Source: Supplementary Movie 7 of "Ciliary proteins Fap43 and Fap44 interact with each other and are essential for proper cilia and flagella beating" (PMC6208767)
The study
The authors tag and delete ciliary proteins in the ciliate Tetrahymena thermophila, and compare swimming and ciliary beating in wild-type cells, FAP43 and FAP44 mutants, and mutants of the two-headed inner dynein arm I1.

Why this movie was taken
It belongs to a set of low-magnification recordings of freely swimming cells. The strain here is probably DYH6coDel, in which part of DYH6, encoding a heavy chain of inner dynein arm I1, is deleted from the macronuclear genome. There is a single panel, in greyscale, with cells bright on a dark background; no fluorescent marker is described for these recordings. The file has 120 frames; no clock or scale bar is visible in the frames supplied. The paper measures swimming paths over 3.2 s of video, but the frame interval of this file is not given.

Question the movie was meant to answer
How do cells of this strain swim, in speed and path?

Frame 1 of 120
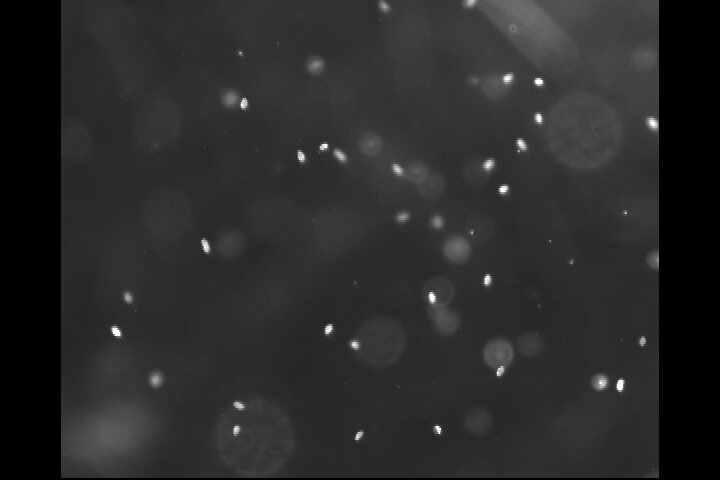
Each bright oval is probably a whole Tetrahymena cell, seen by the light its body scatters. Hundreds of cilia in lengthwise rows drive it, too fine to resolve here. In wild-type Tetrahymena, each cilium makes a power stroke and a recovery stroke, and neighbours beat slightly out of phase as metachronal waves, so the cell moves forward while rotating on a helical path. Inside each cilium, dyneins slide doublet microtubules: outer arms mainly set beat frequency and power, while inner arms shape the bend. The two-headed I1 arm is also a regulatory hub, and FAP43 and FAP44 belong to the complex that tethers its motor heads to the doublet. If this is DYH6coDel, one I1 heavy chain is disrupted, and the movie tests how well the remaining dyneins can propel and steer the cell; in Chlamydomonas, losing I1 slows swimming.

About thirty cells lie dispersed near the focal plane, with long axes pointing in many directions, so the population shows no common heading. Their compact, elongated outlines suggest intact cells with no gross change of form. The pale discs lie out of focus: some may be cells at other depths, but the largest could equally be debris or optical artefacts, so they are not evidence of swollen cells. One frame cannot show speed, path or even which cells are moving.

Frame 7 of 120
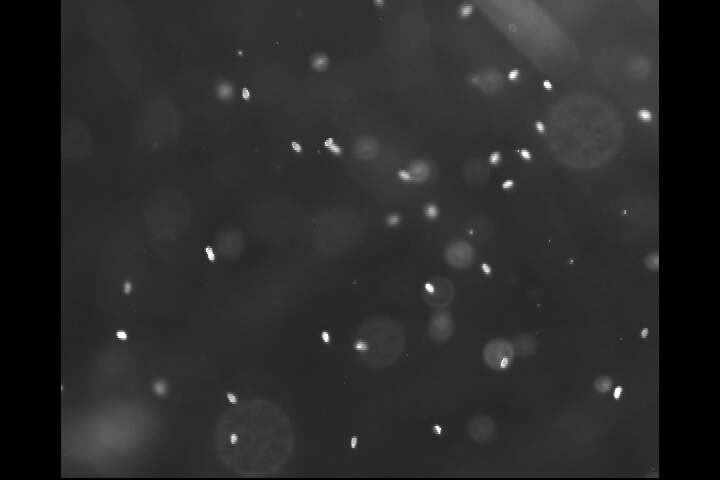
Most cells are actively swimming, so the cilia of this strain still generate net thrust. Nearly every in-focus cell advances steadily by about half to one body length, in many different directions, while the tiny specks among them barely shift, so bulk flow or stage drift cannot explain the motion. Cells travel roughly along their long axes, as expected when ciliary rows sweep water backward. If this is DYH6coDel, outer arms and the remaining inner arms are probably enough to drive the beat, though the unknown frame interval prevents judging a speed defect.

Several cells tilt as they advance, which could be helical wobble or the start of a turn. No cell backs up clearly, so ciliary reversal is not evident. Two cells converge and overlap, possibly at different depths. At least one sharp cell does not move and may be stuck or resting.

Some of the smaller blurred discs move like out-of-focus swimmers, but the largest and several medium ones are fixed and are probably debris or an optical artefact.

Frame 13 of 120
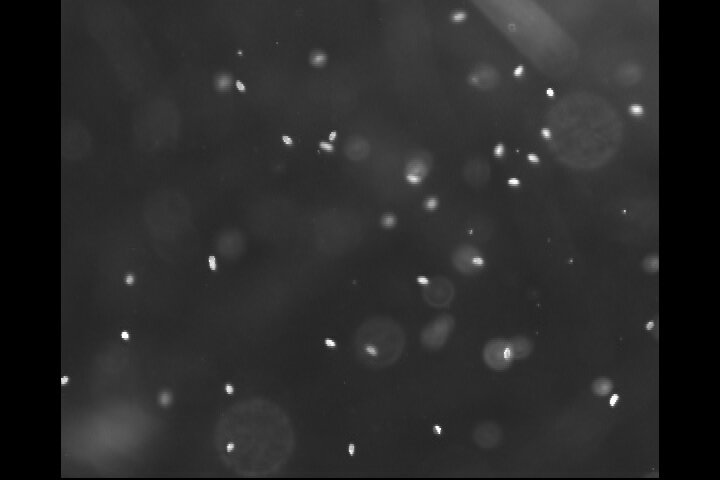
The cells keep up forward swimming without a visible stop or reversal, so their cilia are delivering sustained thrust. Most in-focus cells again advance by roughly half to three-quarters of a body length in small, even steps, at a similar pace to before.

The two overlapping cells have separated: one continues steeply away while the other crosses in a different direction. Neither pauses or backs up, so they were not stuck or paired as mates, and there is no sign of the avoiding reaction, in which calcium entry reverses ciliary beating. They may simply have passed at different depths.

Several swimmers, including those in the middle of the population, swing their long axes by tens of degrees while still advancing. Rotation along a helical path would produce this, though a gradual turn from uneven ciliary force remains possible; repeated swings back and forth would favour the helix. The motionless body still does not move, so it may be an attached or inactive cell.

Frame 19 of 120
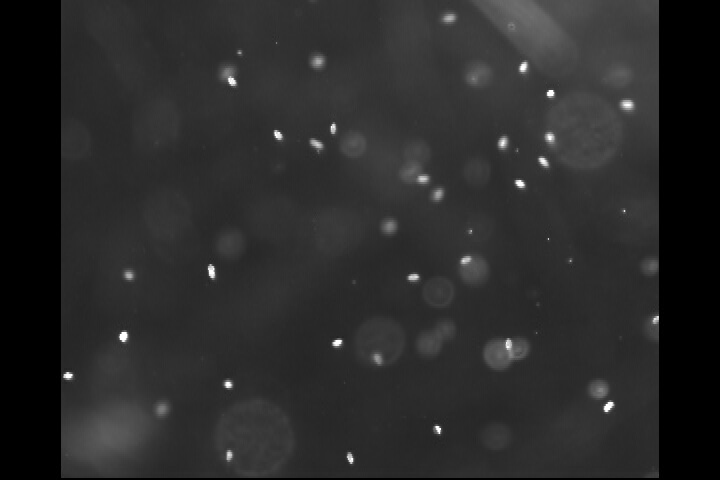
The cells are still swimming forward on sustained ciliary thrust, most again advancing half to one body length without reversing. If these 120 frames are the paper's 3.2 s, which is only a guess, that would be about three to six body lengths per second; wild-type Tetrahymena swam at about 400 micrometres per second in one study (PMC9776847), which is eight or more lengths of a 50-micrometre cell.

Several cells swing their axes smoothly as they go. One near the middle of the population tilts from one side of its direction of travel to the other, so far only one way. Beside the large fixed disc, however, a swimmer that had levelled by nearly 20 degrees now steepens again by the same amount while advancing. This is the first return swing, and it suits rotation on a narrow helix, the path that wild-type T. thermophila follows in open water (PMC8531007).

Cells also move in depth. A sharp swimmer slides clear of blurred ones undeflected, and a blurred oval resolves into two bodies. One rounder cell barely shifts and may be swimming partly toward or away from the focal plane. At least two cells hardly gain ground, possibly attached, inactive or pointing into depth.

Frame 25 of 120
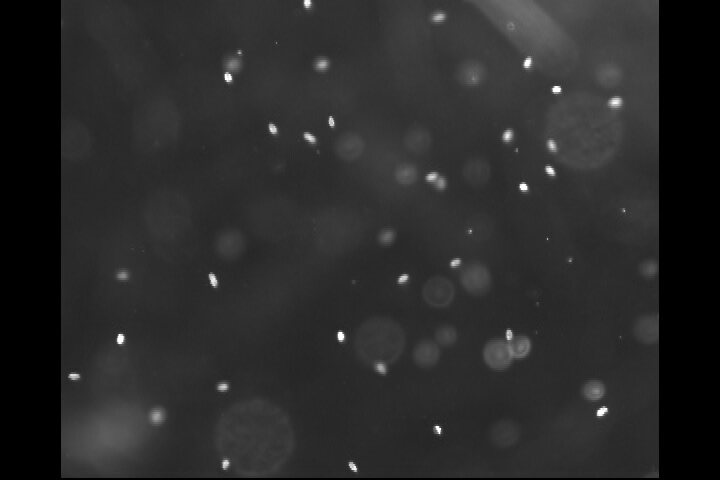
The cells are still propelled forward by continuous ciliary thrust: most in-focus swimmers again cover about half to nearly one body length, at a similar pace, with no visible stop or reversal. Speed varies between cells, but part of that spread is probably motion in depth, which shortens the path seen from above.

The clearest change is in heading. A cell below the middle of the population swings its long axis by roughly 60–70 degrees, and its path bends the same way, from mostly sideways to almost along its new axis. The same cell first headed downward, so it has now turned anticlockwise through more than half a circle only about two body lengths wide. That favours sustained tight turning over a wobble about a straight path. Beside the large fixed disc, by contrast, the swimmer whose axis swung back now bends its path back as well, downward again after levelling, as a narrow helix should. A second swimmer lengthens from nearly round to oval, suggesting its axis rotates into the focal plane.

Two other cells converge until their outlines touch; both keep moving, and one is blurrier, so they are probably at different depths. At least one sharp cell remains motionless.

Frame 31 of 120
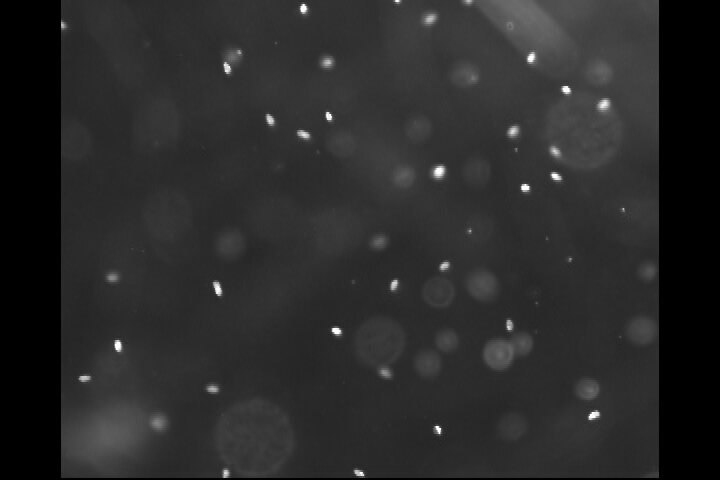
The cells keep swimming forward on steady ciliary thrust, most again covering half to nearly one body length with no visible stop or reversal. Others swim in or out across the edges of the field, so the population seen here is changing.

The two converging cells now overlap as one larger, brighter oval. Before merging, the sharp cell came in sideways while the blurrier one cut across it, and the combined outline keeps moving without a jolt. That fits crossing at different depths, with their scattered light adding up; their separation would confirm it, while contact or pairing is not excluded.

Two cells below the middle of the population swing their axes by roughly 35–55 degrees while advancing, so thrust is maintained as heading changes. Both have turned anticlockwise from the start, so they are circling rather than wobbling. A swimmer on the left of the population behaves differently: it keeps to an almost straight line while its path and axis rock gently to either side, as rotation on a narrow helix would produce.

One compact swimmer barely shifts while its neighbours advance, perhaps because it is moving in depth or is slow. The sharp cell in the lower part of the field remains stationary, but nothing shows whether its cilia still beat.

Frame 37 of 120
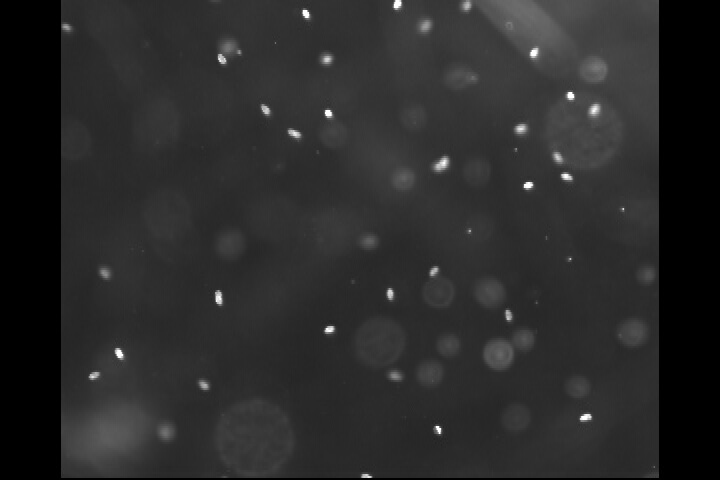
The two overlapping cells keep moving as one outline, which now lengthens into two joined lobes with no jolt or stop. They have shifted relative to each other but not parted, which fits swimmers at different depths, though contact remains possible.

Elsewhere, cilia maintain forward thrust, carrying most cells another half to one body length without visible reversal. Two patterns of swimming are now distinct. Below the middle of the population, two swimmers go on turning anticlockwise, their axes swinging by 25–45 degrees with the path following, so they trace circles. Below the large fixed disc, one cell's path swings back from downward to upward as its axis tilts back, and its neighbour's path levels again after steepening. These return swings suit body rotation on a narrow helix about a fairly straight course. If I1 is disrupted here, the remaining dyneins still support this rotation.

A few cells scarcely shift, and the sharp one near the bottom stays fixed.

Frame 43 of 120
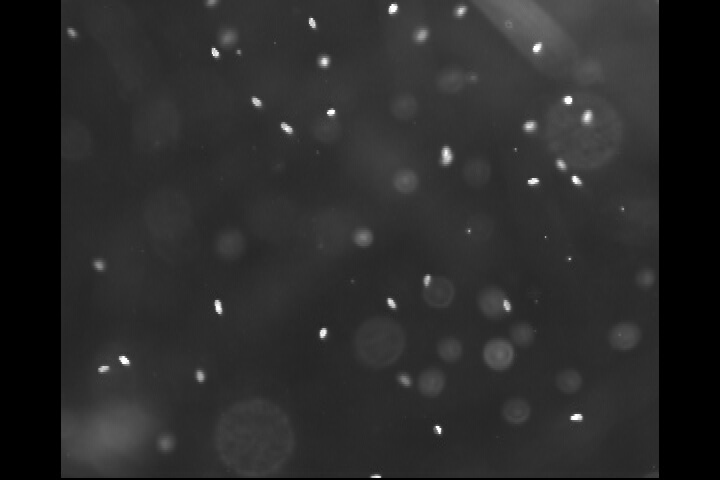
The two overlapping swimmers still have not separated. Their joint outline stays compact and swings from oblique to nearly upright while moving on smoothly. They may be swimming almost in step at different depths, with only their relative positions changing, but touching or briefly adhering cells would look similar. They arrived as two separate bodies, which argues against one dividing cell.

Around them, sustained forward ciliary thrust carries most cells another half to one body length, with no visible reversal. Several axes again turn smoothly. Below the middle of the population, the tightest circling swimmer steepens its axis by roughly 55 degrees while its path bends the same way, and it has now almost closed a loop about two body lengths across. Two neighbours to its right turn in the same sense on wider arcs. The near-straight swimmer on the left again rocks to one side and back, so circling and narrow helical swimming coexist here. One oval rounds up as it slows, probably tipping its axis into depth. The sharp cell near the bottom remains fixed.

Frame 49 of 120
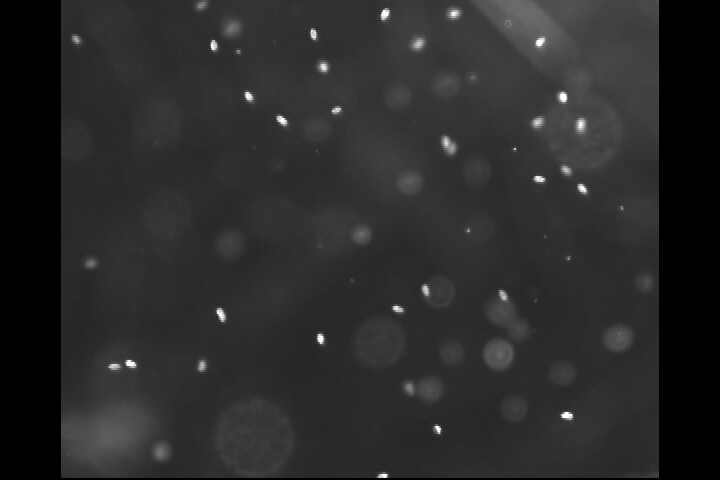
The overlapping pair now resolves into two bodies, joined by a notched outline but still touching. A sharper, elongated cell lies beside a blurrier one, and both advance together by nearly a body length without a jolt. Their difference in focus supports two cells swimming nearly in step at different depths, though with no clear gap, contact or brief adhesion remains possible.

Elsewhere, cilia keep up forward thrust without visible reversal. Below the middle of the population, the tight looper closes a full circle and returns close to where it began. Its net ciliary force is therefore probably asymmetric, or a nearby surface adds drag; a narrow helix alone would not bring it back. Its two neighbours swing their axes by about 30 degrees in the same anticlockwise sense with their paths following, on arcs wider than the looper's.

Among the swimmers near the large fixed disc, a round outline becomes oval, probably as that cell's axis rotates toward the focal plane. The sharp cell near the bottom still gains no ground.

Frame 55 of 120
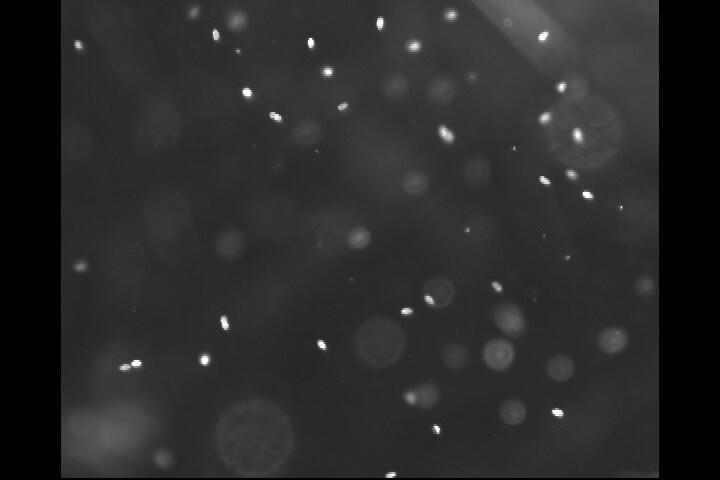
The cells sustain forward ciliary thrust, most gaining another half to one body length with no visible stop or reversal. Below the middle of the population, one wide-circling swimmer's axis levels from oblique to nearly parallel with its path, continuing its anticlockwise turn. A cell below the large fixed disc tilts away from its nearly straight path by roughly 20–30 degrees; it has now swung to and fro more than once on a steady overall course, which is good evidence for rotation on a narrow helix. One repeat takes roughly 23 frames and three to four body lengths.

The overlapping pair closes its notch again and moves on as one elongated outline. Shifting relative position at different depths still explains this, though adhesion remains possible. Two blurred swimmers likewise converge and merge in outline without stopping.

In the lower left, a trailing cell gains on the one ahead, covering nearly twice the distance; unequal thrust or motion in depth could cause this. One nearby cell sharpens and another blurs, showing movement in depth. The sharp cell near the bottom stays put.

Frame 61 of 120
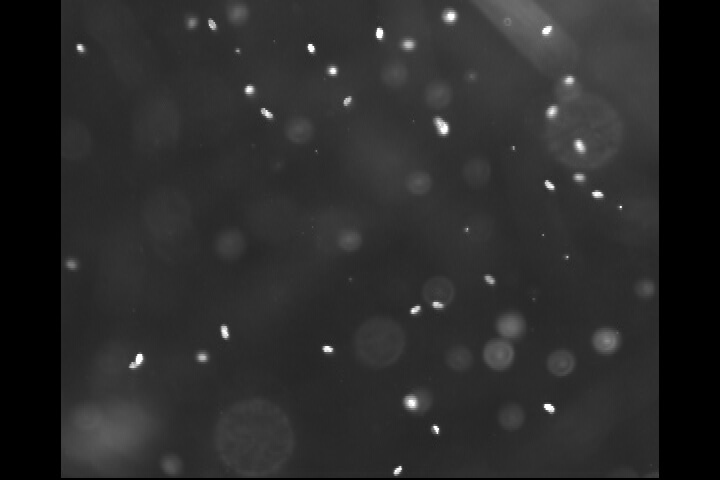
The cells keep advancing on forward ciliary thrust, most by half to nearly one body length, while their headings change independently. Below the middle of the population, one swimmer tilts past its level axis as its path bends upward, and its close neighbour levels as its descending path flattens. Both have turned anticlockwise throughout, so these are further arcs of wide circles rather than wobble about a straight path; the tight looper to their left is already well into its second turn. Below the large fixed disc, one cell steepens while two neighbours level out, as helical swimmers at different phases would, so a shared current is unlikely to be rotating them.

In the lower left, the trailing cell reaches the leader, which has gained less ground while swinging steeply upward; their outlines now touch, but neither backs up. Near the bottom, one of two overlapping blurred swimmers sharpens while the other stays blurred, supporting separation in depth there. The earlier elongated pair remains one outline, and its two ends are now similarly sharp, which weakens the case for different depths and leaves contact possible.

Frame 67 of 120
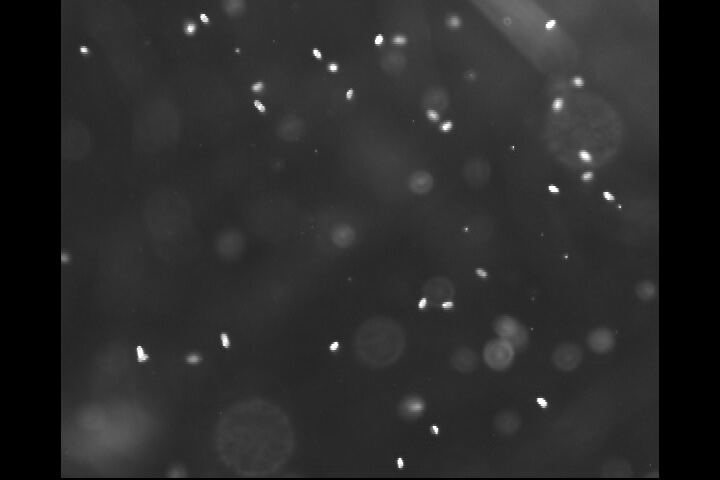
The long-overlapping pair in the upper middle has come apart with a clear gap, so these are two independent swimmers, not a dividing cell or a lasting mating pair. One swims on along its axis while the brighter one edges the opposite way. They had kept together for about five body lengths, turning in step, and looked similarly sharp just before parting, so brief contact is as likely as passage at different depths. The brighter cell first rounds up, then lengthens along the opposite diagonal, probably because its axis tips through depth and back.

Elsewhere, forward ciliary thrust carries most cells another half to one body length, with no visible reversal. In the upper left, a swimmer that had rounded up with little displacement lengthens again and leaves more than 90 degrees off its old heading; it moves along its new axis and never backs up, so it probably turned through depth. Below the middle of the population, one circling swimmer tilts to steeply oblique as its path turns upward, continuing its anticlockwise loop.

In the lower left, the trailing cell slides past the leader's rear to its other side; neither backs up, so contact, if any, triggers no visible avoiding reaction.

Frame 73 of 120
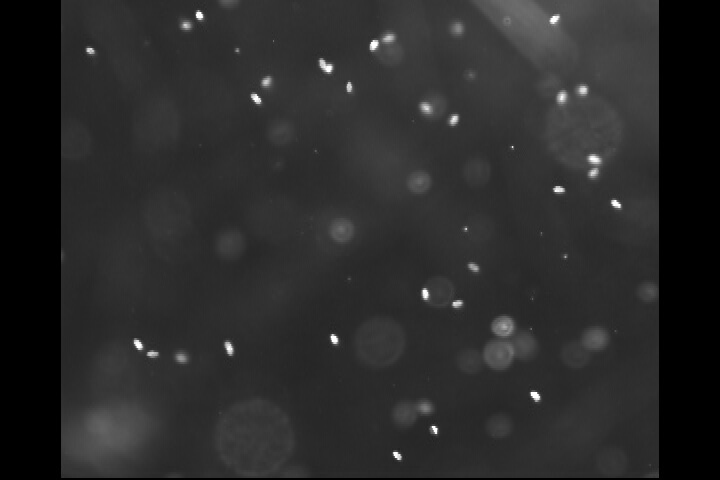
The overlapping pair in the lower left now separates completely, so these are two freely swimming cells, not lastingly attached ones. The steep cell swims up along its axis while the flatter one leaves sideways, and neither visibly backs up. Two blurred swimmers near the bottom also come apart, while a new pair meets in the upper middle and touches in outline, so such encounters are brief.

Forward ciliary thrust continues in most cells at a similar pace. Below the middle of the population, the swimmer whose path turned upward earlier swings on past upright in the same direction, and has nearly closed a circle about four body lengths across. To its left, the tight looper, now well into its second loop, bends its path from sideways to straight up while its axis tilts past upright. Both turn anticlockwise without a return swing, which suits persistent asymmetry in net thrust or surface drag, not narrow wobble. The sharp cell near the bottom remains fixed.

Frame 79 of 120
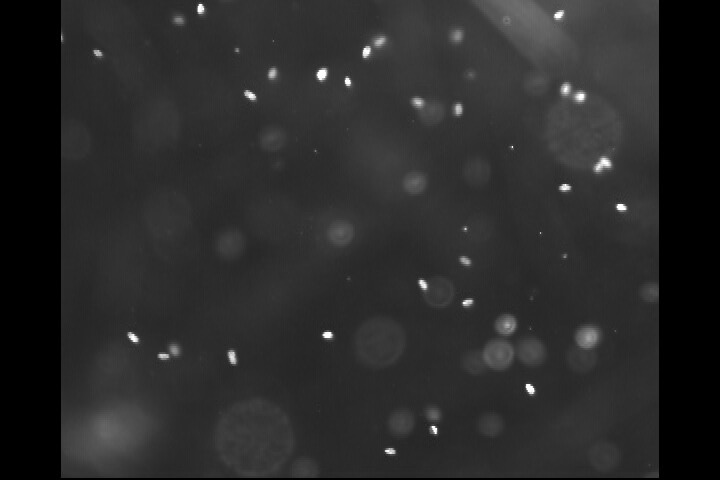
The cells sustain forward ciliary thrust while many curve, and I see no stop or reversal. Below the middle of the population, the swimmer that had turned past upright keeps turning the same way and closes its first full circle. To its left, the tight looper swings from steep to nearly level as its path bends sideways, in its second loop.

Most clear swings here are anticlockwise as viewed, and several of these belong to circling cells, which keep that sense. Chance would not readily give such agreement; a shared handedness of body rotation near one surface, where drag can curve rotating cells one way, would. One cell at the lower edge of the large fixed disc tilts the opposite way, so the bias is not universal, and helical swimmers tilt both ways by turns.

That cell also meets another until their outlines touch, and a second pair meets in the lower left; all four keep moving. The touching pair in the upper middle now merges into one compact outline, probably by overlap in depth. The sharp cell near the bottom stays fixed.

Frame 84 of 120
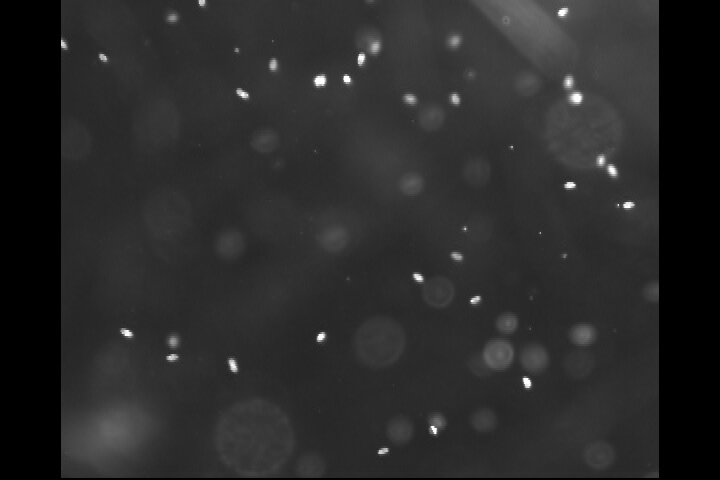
The cells continue to swim on forward ciliary thrust, and several of the same swimmers keep turning in the same sense. The tight looper below the middle of the population swings on past level, its path now bending slightly downward as it nears the end of its second loop. The wider-circling swimmer to its right flattens its axis in the same anticlockwise sense, as does a cell in the lower left. Axis and path turn together without a return swing in both circling cells, so steady asymmetry in ciliary force or drag near a surface would both fit. From this recording alone, I cannot attribute the curving to loss of I1.

The pair at the lower edge of the large fixed disc slides past side by side and separates in opposite directions. The lower-left pair also parts, one cell swimming up as the other passes beneath. None visibly backs up, so these encounters provoke no avoiding reaction. Near the bottom, a blurred swimmer approaches the fixed sharp cell, which still gains no ground.

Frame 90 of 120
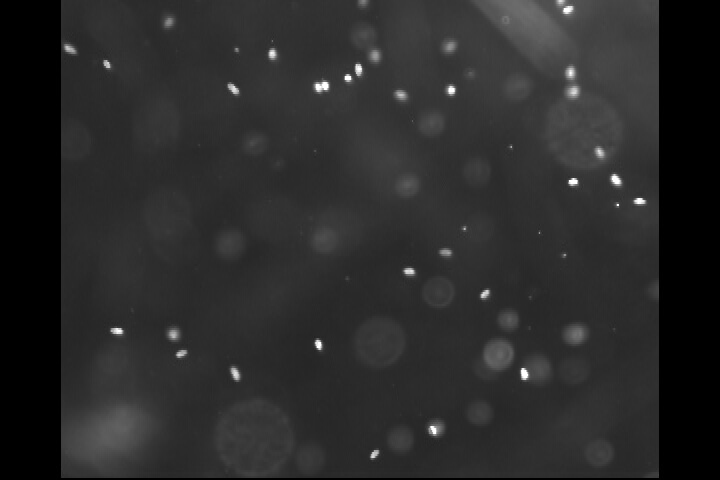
The cells hold steady forward thrust, and the tight looper below the middle of the population has now gone round twice without backing up. Its axis swings from shallow to nearly upright and it travels mostly downward again, as it did at the start. So small and regular a circle rules out a narrow helix about a straight course for this cell, leaving uneven thrust, surface drag or a wide, flat helix seen nearly end-on.

Several others also turn anticlockwise, while two cells in the upper left steepen clockwise. Those two are on wavy, advancing paths, where the axis swings each way in turn, so they do not count against a shared sense among the circling cells.

The compact pair in the upper middle resolves into two touching lobes, so it was two cells overlapping. Near the bottom, a blurred swimmer now overlaps the fixed sharp cell without shifting it, consistent with different depths.

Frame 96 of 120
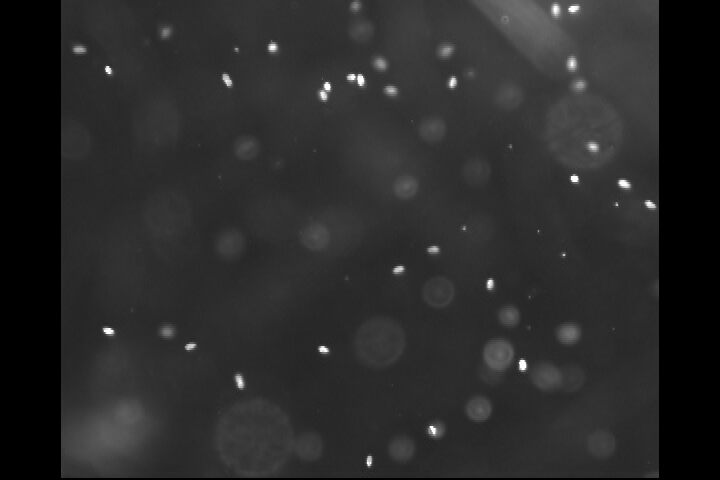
The cells keep swimming on forward ciliary thrust, and the tight looper below the middle of the population has begun its third circle without backing up: its axis swings from nearly upright to shallow and it edges sideways again. Repeating the same small circle means its net thrust or drag is steadily asymmetric, although a wide helix seen nearly end-on remains possible.

Turning still differs between cells. Among the cells below the large fixed disc, one leading swimmer tilts clockwise while the one behind levels anticlockwise. Both travel on wavy, advancing paths, so opposite phases of helical rotation explain this, and a shared current is unlikely to rotate them. The one behind had earlier curved anticlockwise through more than half a circle, so a cell can apparently leave an arc and resume a helical course.

In the upper middle, the two-lobed pair shifts from side by side to one above the other as one cell moves away downward; another two cells draw together and touch. None visibly recoils. Near the bottom, the blurred body still overlaps the fixed sharp cell, which has not moved with it.

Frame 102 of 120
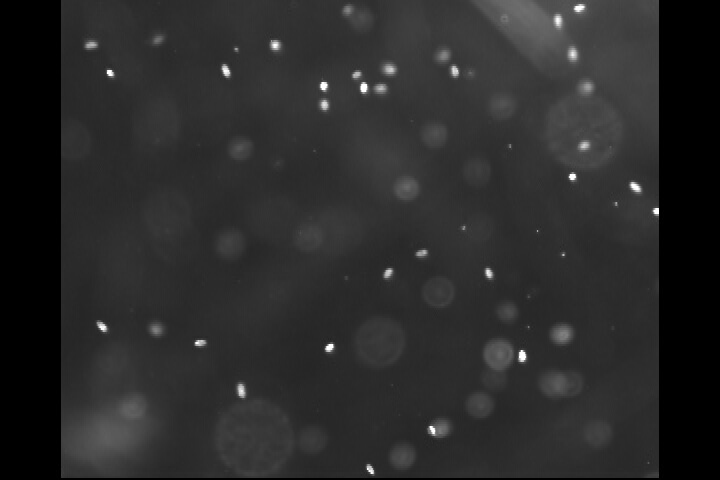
The cells hold forward ciliary thrust, and the tight looper below the middle of the population, in its third circle, travels sideways and slightly up with its axis tilting anticlockwise past level. A neighbour to its upper right has now also closed a full circle, about five to six body lengths across. Their net ciliary force probably stays asymmetric, or a nearby surface adds drag, though wide helices seen nearly end-on are not excluded.

Three swimmers to the looper's upper right rotate anticlockwise as viewed, while two in the lower left and one near the right edge turn clockwise. The clockwise ones are on wavy, advancing paths, so they fit one phase of helical rotation. The mixture argues against a shared current.

Both touching pairs in the upper middle now show clear gaps, so these were passing encounters. Near the bottom, the blurred body slides to one side of the fixed sharp cell without shifting it, again supporting different depths, although their outlines still touch.

